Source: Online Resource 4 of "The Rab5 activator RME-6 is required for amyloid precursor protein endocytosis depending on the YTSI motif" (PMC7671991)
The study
The authors ask how short sequence motifs in the intracellular tail of the amyloid precursor protein (APP), and proteins that bind them, affect the uptake of APP from the cell surface. They compare normal APP with mutants lacking one or more motifs, in cultured cells.

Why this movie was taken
It is the normal APP recording (label "APP WT") in a live antibody uptake series. Mouse neuroblastoma N2a cells were transfected with APP carrying a myc tag on its extracellular end. On ice, which stops endocytosis, they were incubated for 30 min with an anti-myc antibody coupled to Alexa 488 (green), and unbound antibody was washed off. Green therefore reports antibody bound to APP that was at the surface at labelling. Warm medium (37 °C) was then added and imaging began immediately: widefield, no z-stack, autofocus on, one image per minute for about 20 min. Single panel; scale bar 10 µm; no clock printed.

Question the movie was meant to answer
Where in the cells is the antibody-labelled APP after warming, and does its distribution or brightness change over time?

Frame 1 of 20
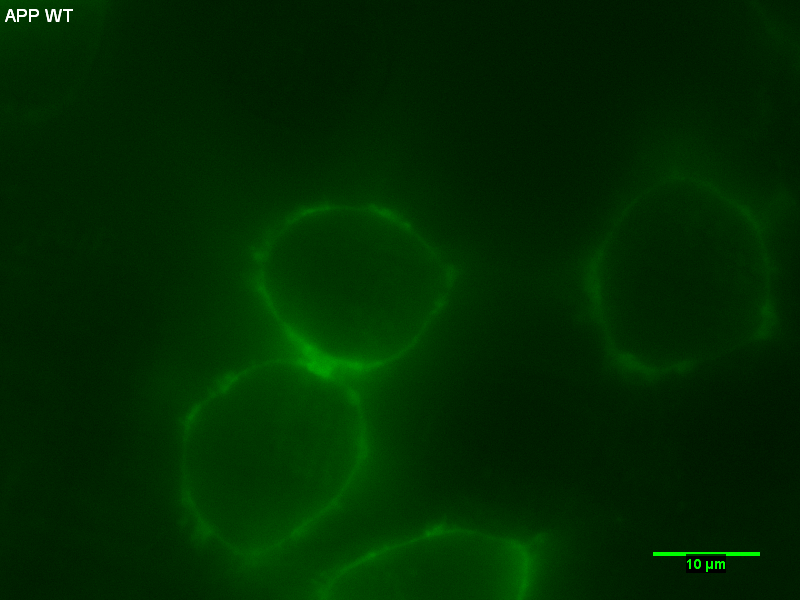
These N2a cells carry myc-tagged APP in their plasma membranes, with the tag outside and a short tail in the cytosol. From other work, that tail contains sorting motifs, notably YENPTY, which binds clathrin and its adaptor AP-2 [PMC4691124] and so helps draw APP into clathrin-coated pits. Vesicles then deliver it to early endosomes, from which it can be recycled, sent to lysosomes or cut by β-secretase. Cold stopped this traffic while the antibody bound, so the label marks one cohort of surface APP; warming should restore membrane flow and let the motifs act. APP made later stays dark.

For now the cohort is still at the surface. Each cell has a continuous labelled rim and no distinct internal puncta. The interior holds only a faint haze, already slightly mottled on one side of each touching cell; out-of-focus membrane above and below is the simplest source in widefield, though cytoplasmic autofluorescence or a trace of earlier uptake could add to it. The rim is uneven, with thicker patches and short fringes that suggest membrane folds or small protrusions, though early clustering by the bivalent antibody is also possible. Label is strongest where two cells touch, most simply because two membranes lie together there; APP enrichment at the contact is possible but not shown. Rim intensity differs between cells, probably reflecting how much APP each displays. Uptake should appear as puncta inside the rim that grow beyond this starting mottle.

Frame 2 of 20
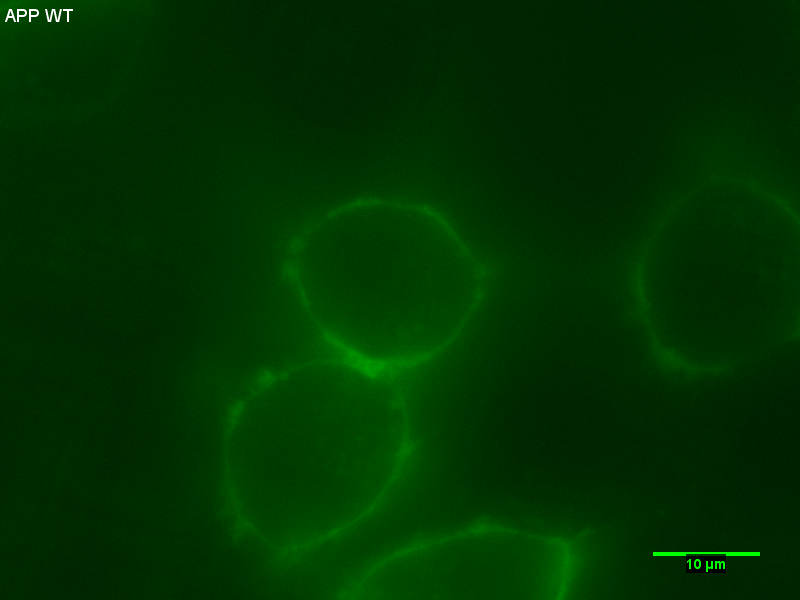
The labelled APP is still almost entirely at the cell surface one minute into warming. Every rim remains continuous, and the contact between the two touching cells is still the brightest site. The cell interiors look slightly hazier and grainier, but the surroundings have brightened too and no speck stands out clearly, so I would not call this uptake yet.

The lower cell of the pair hints at reorganisation within the membrane: patches on its outer shoulder now look more like separate knots than thickened stretches of rim. Membrane ruffling as the cytoskeleton warms, or APP gathering under the bivalent antibody, could do this; a small focus change could too. Clathrin-coated pits typically take tens of seconds to a minute or so to form and pinch off at 37 °C, so the first vesicles may already be leaving, too small and dim to resolve here. The cells' shared sideways shift is stage drift, not migration.

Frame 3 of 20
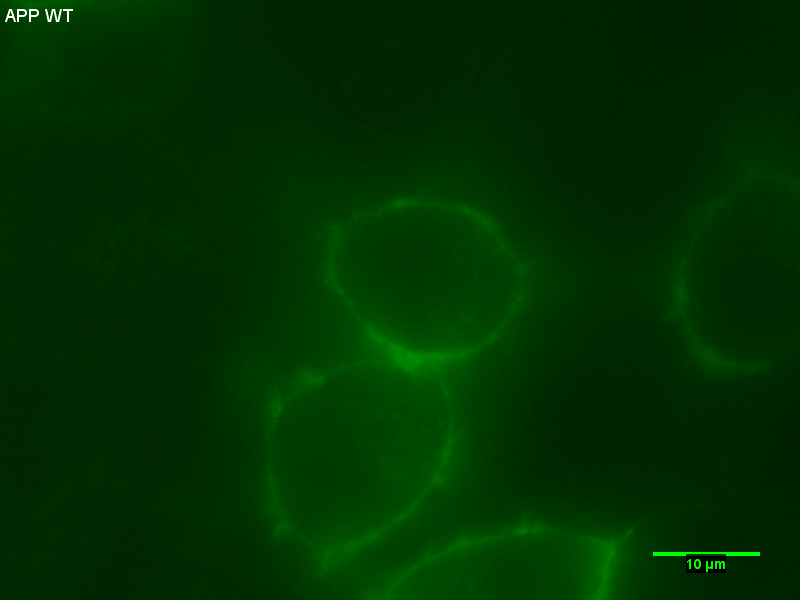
The labelled APP remains overwhelmingly at the surface two minutes into warming, with no internal puncta that I can separate from the haze. Rims are still continuous, so any APP already internalised is a small fraction or sits in vesicles too dim for widefield. A lag is plausible: cells and dish may still be reaching 37 °C, and many small vesicles must usually fuse into early endosomes before a bright spot appears.

The two knots on the lower cell's outer shoulder have persisted, so they are unlikely to be momentary focus effects. They lie on or slightly outside the rim, which fits membrane folds or short protrusions better than endosomes, although antibody-clustered APP could contribute. On the side facing away from them, a small bead now stands out along the rim, perhaps another local fold or cluster. The cell–cell contact remains brightest, giving no sign that APP is preferentially leaving there.

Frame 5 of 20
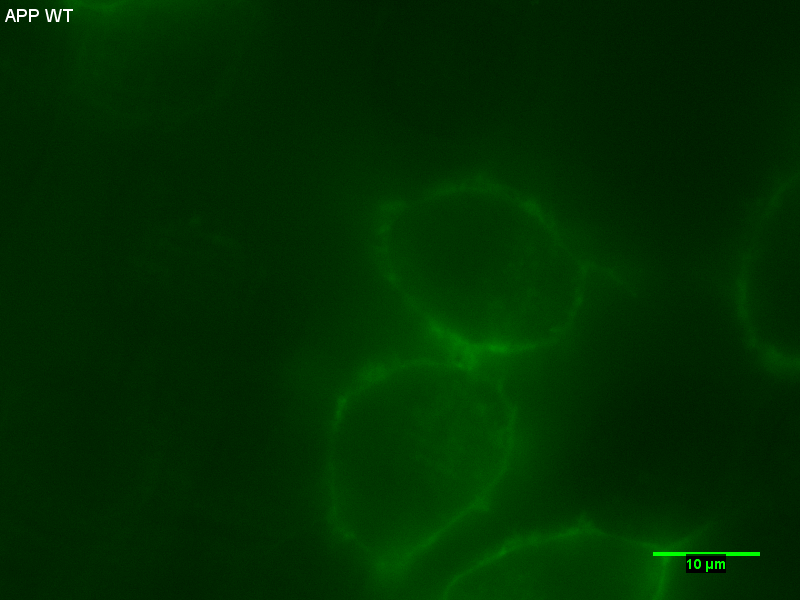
Labelled APP may now be starting to enter the cells, though most is still at the surface four minutes into warming. A small spot appeared just inside the lower cell's rim near the contact at three minutes. By four minutes the faint mottling that this side of the cell already had before warming is stronger and breaks into grains, with a weaker version in the upper cell. Vesicles fusing into early endosomes beneath the membrane would look like this, but because some texture was there from the start, only the increase can count as possible uptake. Rims have lost roughly a sixth of their signal in two minutes, which fits some APP leaving, but bleaching or a focus shift onto folded membrane above or below could explain both changes.

The surface is clearly active. The upper cell shows a thin labelled process on its free side, a stub at three minutes and about 5 µm long at four, probably an actin-driven filopodium or a retraction fibre carrying APP in its membrane. The contact has loosened from a solid bright band into strands around a small gap, suggesting that the two membranes are partly separating or rearranging their folds.

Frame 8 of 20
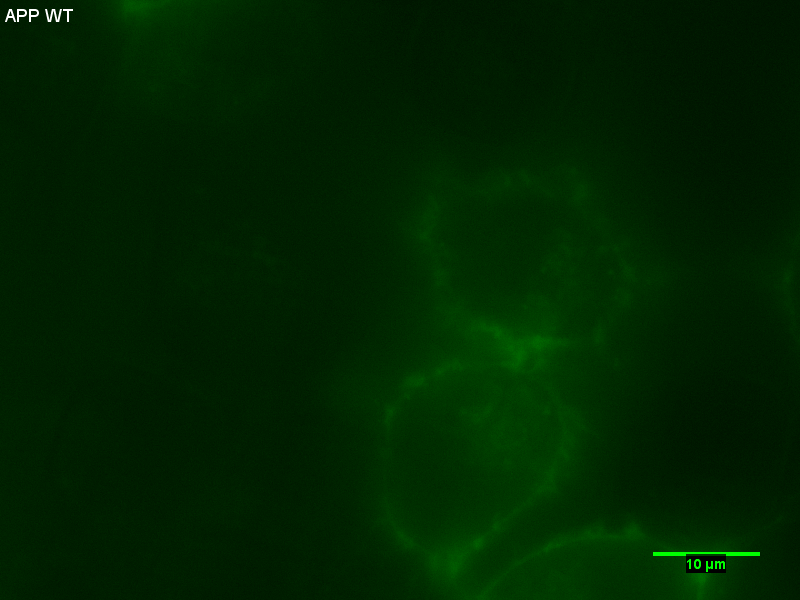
Uptake of labelled APP now looks likely in both touching cells, although much of the cohort is still at the surface seven minutes into warming. The mottled patch in the lower cell has persisted each minute and sharpened into grains and short strands, and the upper cell has gained similar grains. In both, these lie to one side of a large label-poor area, probably the nucleus. That asymmetry fits early endosomes gathering in the organelle-rich cytoplasm beside it, perhaps carried along microtubules, though folded membrane above or below remains possible without z-sections.

The upper cell's smooth rim has become ragged and faint in stretches, and its free side has lost about half its signal in three minutes, while the lower cell's rim remains largely continuous and dims only slightly. Bleaching would act on both cells alike, so most of the difference must be local: membrane ruffling, loss of surface APP or a local focus change. The upper cell's thin process is now only a blur in the same place, so it has more likely left the focal plane than retracted. The contact is still bright and bridged by strands, which weakens my earlier suggestion that the cells were separating.

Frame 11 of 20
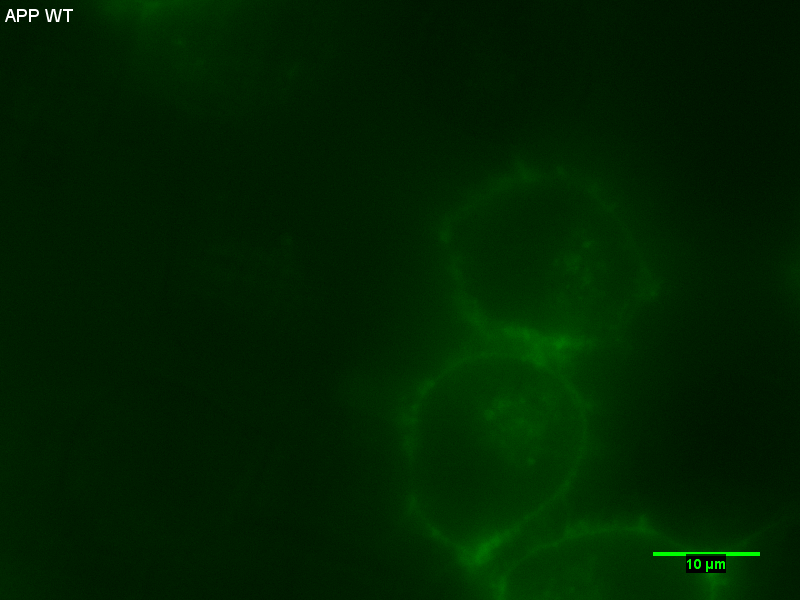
Labelled APP has now very probably been internalised and is collecting in endosomes beside the nucleus in both touching cells, ten minutes into warming. In the lower cell, the loose grains have condensed over three minutes into a compact cluster with brighter spots, and a separate spot at its edge has lasted two consecutive minutes. The upper cell's grains have also resolved into distinct puncta. Both rims are thin while these puncta lie several micrometres inside, which makes overlying membrane folds less likely, though sharper focus may exaggerate the gain. Early endosomes fusing and moving along microtubules toward the centrosome would build such a cluster; whether it includes recycling endosomes or lysosomes cannot be told without markers.

Much of the cohort remains at the surface. The upper cell's ragged outline has become rounder and smoother, so its raggedness was a passing ruffle or focus change, but its free rim stays at about two fifths of its starting signal, so that dimming has lasted. Meanwhile the lower cell's tapered tip, which has crept about 3 µm along the neighbour below since warming, has gathered label and is now as bright as the contact. No new APP can acquire antibody, so labelled membrane there must be folding, piling up or coming into focus.

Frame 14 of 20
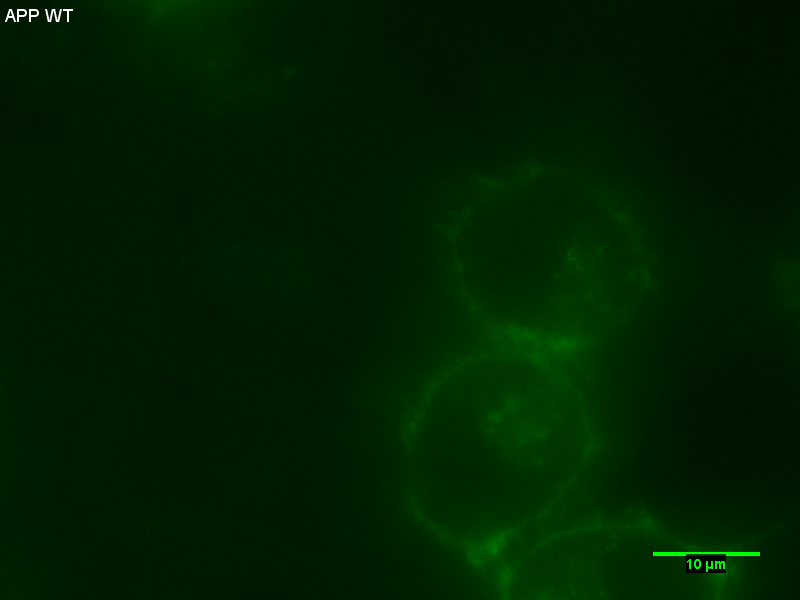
The endosomes holding internalised APP are consolidating beside the nucleus thirteen minutes into warming. In the lower cell the cluster keeps its place, but the grains on its nuclear side have merged or gathered into a few larger, brighter spots. They stood out by twelve minutes and remain now, while the free rims have barely changed since ten minutes. Bleaching alone would dim both, so continued delivery and endosome fusion probably concentrate the label, although vesicles bunching below the resolution limit would look the same.

The separate spot at the cluster's edge has stayed within about half a micrometre in five consecutive images, suggesting a tethered or slow endosome. The upper cell has kept a small cluster on the nuclear side in each of the last images, and it is now its brightest site. The other puncta rearrange more: several lay toward the outer rim at twelve minutes and most are no longer distinct. One image per minute cannot show whether they travelled inward or left focus.

The surface also stays busy. The contact and the lower cell's bright tip keep abundant label, thin labelled strands now span the gap between the lower cell and the neighbour below, probably filopodia or retraction fibres, and the upper cell's free side still forms short protrusions.

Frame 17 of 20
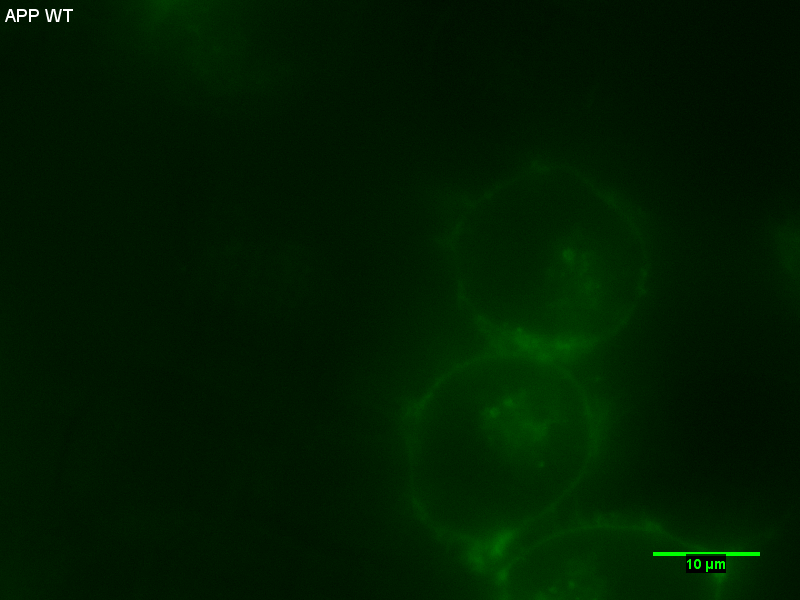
Internalised APP is now held in fairly stable endosomes beside the nucleus, with slower rearrangement than earlier, sixteen minutes into warming. In the upper cell, the bright spot on the nuclear side persists in every image and has become rounder and more compact. Fewer puncta remain toward the outer rim, which fits vesicles moving inward and fusing, although some may simply have left focus. The lower cell keeps its cluster and bright nuclear-side spots, and the neighbour below it also contains distinct puncta, so uptake is not peculiar to the touching pair.

The separate spot at the lower cell's cluster was not clear a minute ago but now appears in almost the same place. It may have left and re-entered focus, so my case for one tethered endosome is weaker.

The upper cell's free-side protrusions are less distinct and its rim is faint. Retraction, continuing uptake, bleaching or focus could contribute. The contact still holds abundant label, so surface APP is far from exhausted.

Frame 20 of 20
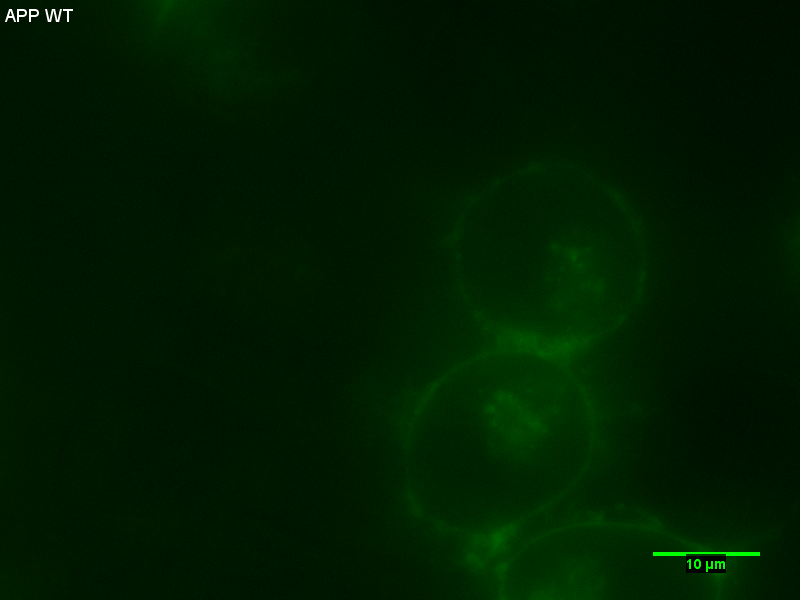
The endosomes holding internalised APP stay beside the nucleus and rearrange only in detail nineteen minutes into warming. In the lower cell, the two bright spots on the nuclear side keep their places, while the clump on the far side of the cluster has become linked to one of them by a grainy strand that holds in the last two images. The upper cell's compact spot also persists, but smaller spots now surround it, making the group looser. Endosomes extending tubules, dividing, or newly arriving along microtubules could do this, as could a slight focus change, since both cells changed together. The separate spot at the lower cell's cluster is gone again, so I drop the idea of one tethered endosome.

The thin rims, the contact and the lower cell's tip still carry label. Over the movie, then, part of the surface cohort moved into a perinuclear pool while much stayed outside. The free rims lost most of their signal in the first seven or eight minutes and much less afterwards, while the pool kept brightening until about fifteen minutes and then levelled off. That order fits uptake followed by inward sorting, but bleaching and focus prevent reading the rim's dimming as an uptake rate, and recycling would not show separately.

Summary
These N2a cells display myc-tagged APP at their surface. From other work, motifs in its cytosolic tail recruit adaptors that draw it into clathrin-coated pits and then early endosomes. Antibody bound on ice marks one surface cohort, and warming lets membrane traffic resume.

At 0–2 minutes the cohort formed continuous rims, brightest where two cells touched, with no distinct internal puncta but a faint mottle on one side of each cell. That mottle grew into grains from about 4 minutes, suggesting the first uptake. By 7 minutes both touching cells held grains beside a label-poor area, probably the nucleus, and by 10 minutes these were a compact cluster in the lower cell and distinct puncta in the upper one. Brighter spots stood out from 12 minutes and kept their places to the end, while a strand linked parts of the lower cluster and smaller spots gathered round the upper one at 18–19 minutes. Endosomes gathering along microtubules and fusing probably built this pool. Rims dimmed mainly in the first 7 minutes. The membrane stayed active, with ruffles, short protrusions and strands to a neighbour, and the contact kept abundant label throughout.

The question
Antibody-labelled APP starts at the plasma membrane. After warming, part of it moves into puncta that gather beside the probable nucleus, while much stays at the surface, especially at cell contacts. The movie answers clearly that the distribution changes: compare frames 1 and 3 (rim, with only faint interior mottle) with 8 (first convincing grains), 14 and 20 (perinuclear clusters). In the same paper's recording of normal APP with dynasore, which inhibits dynamin, no cluster grows over the same time, which argues against bleaching, autofluorescence or overlying membrane as its source. Recordings of APP lacking YTSI or NPTY also show no such cluster in the cells I compared, so the motifs probably matter, though these are single fields.

It answers brightness only partly. The free rims of the two touching cells fell by about half to two thirds, mostly before the clusters became prominent, against roughly none to a quarter with dynasore. Uptake probably explains part of that, but imaging settings may differ and focus changes, so no uptake rate follows. Without compartment markers, "endosomes" is an inference: in other cells, antibody binding sends surface APP to lysosomes by macropinocytosis within 15 minutes [PMC4501290].

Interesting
First, label persists at the contact between the touching cells, falling by about 40% in the first 7 minutes and then levelling off, and a second bright patch builds at the lower cell's tip facing the neighbour below (frames 8–13), then persists. APP might be held there by trans-binding, for which adhesion assays give evidence [PMC4253958], or folded membranes may simply overlap. Contacts are also bright in the mutants and with dynasore, so tail-driven uptake does not create the enrichment. I am sure of the label, unsure of its cause. Test: compare with a general membrane dye and an APP mutant lacking the adhesive domain.

Second, late on, a strand links spots in the lower cluster and the upper group loosens, although the main spots stay. This could be tubulation toward recycling or new vesicles arriving, but focus could mimic it; confidence is low. Test: faster confocal stacks with Rab5, Rab11 and LAMP1 markers.

Third, the upper cell's outline turns ragged at 7 minutes, still carries protrusions at 13, and is smooth by 19. The actin cortex may be recovering from cold; confidence is moderate for the shape change, low for the cause. Test: image actin during rewarming, with and without antibody, including Fab fragments to exclude cross-linking.

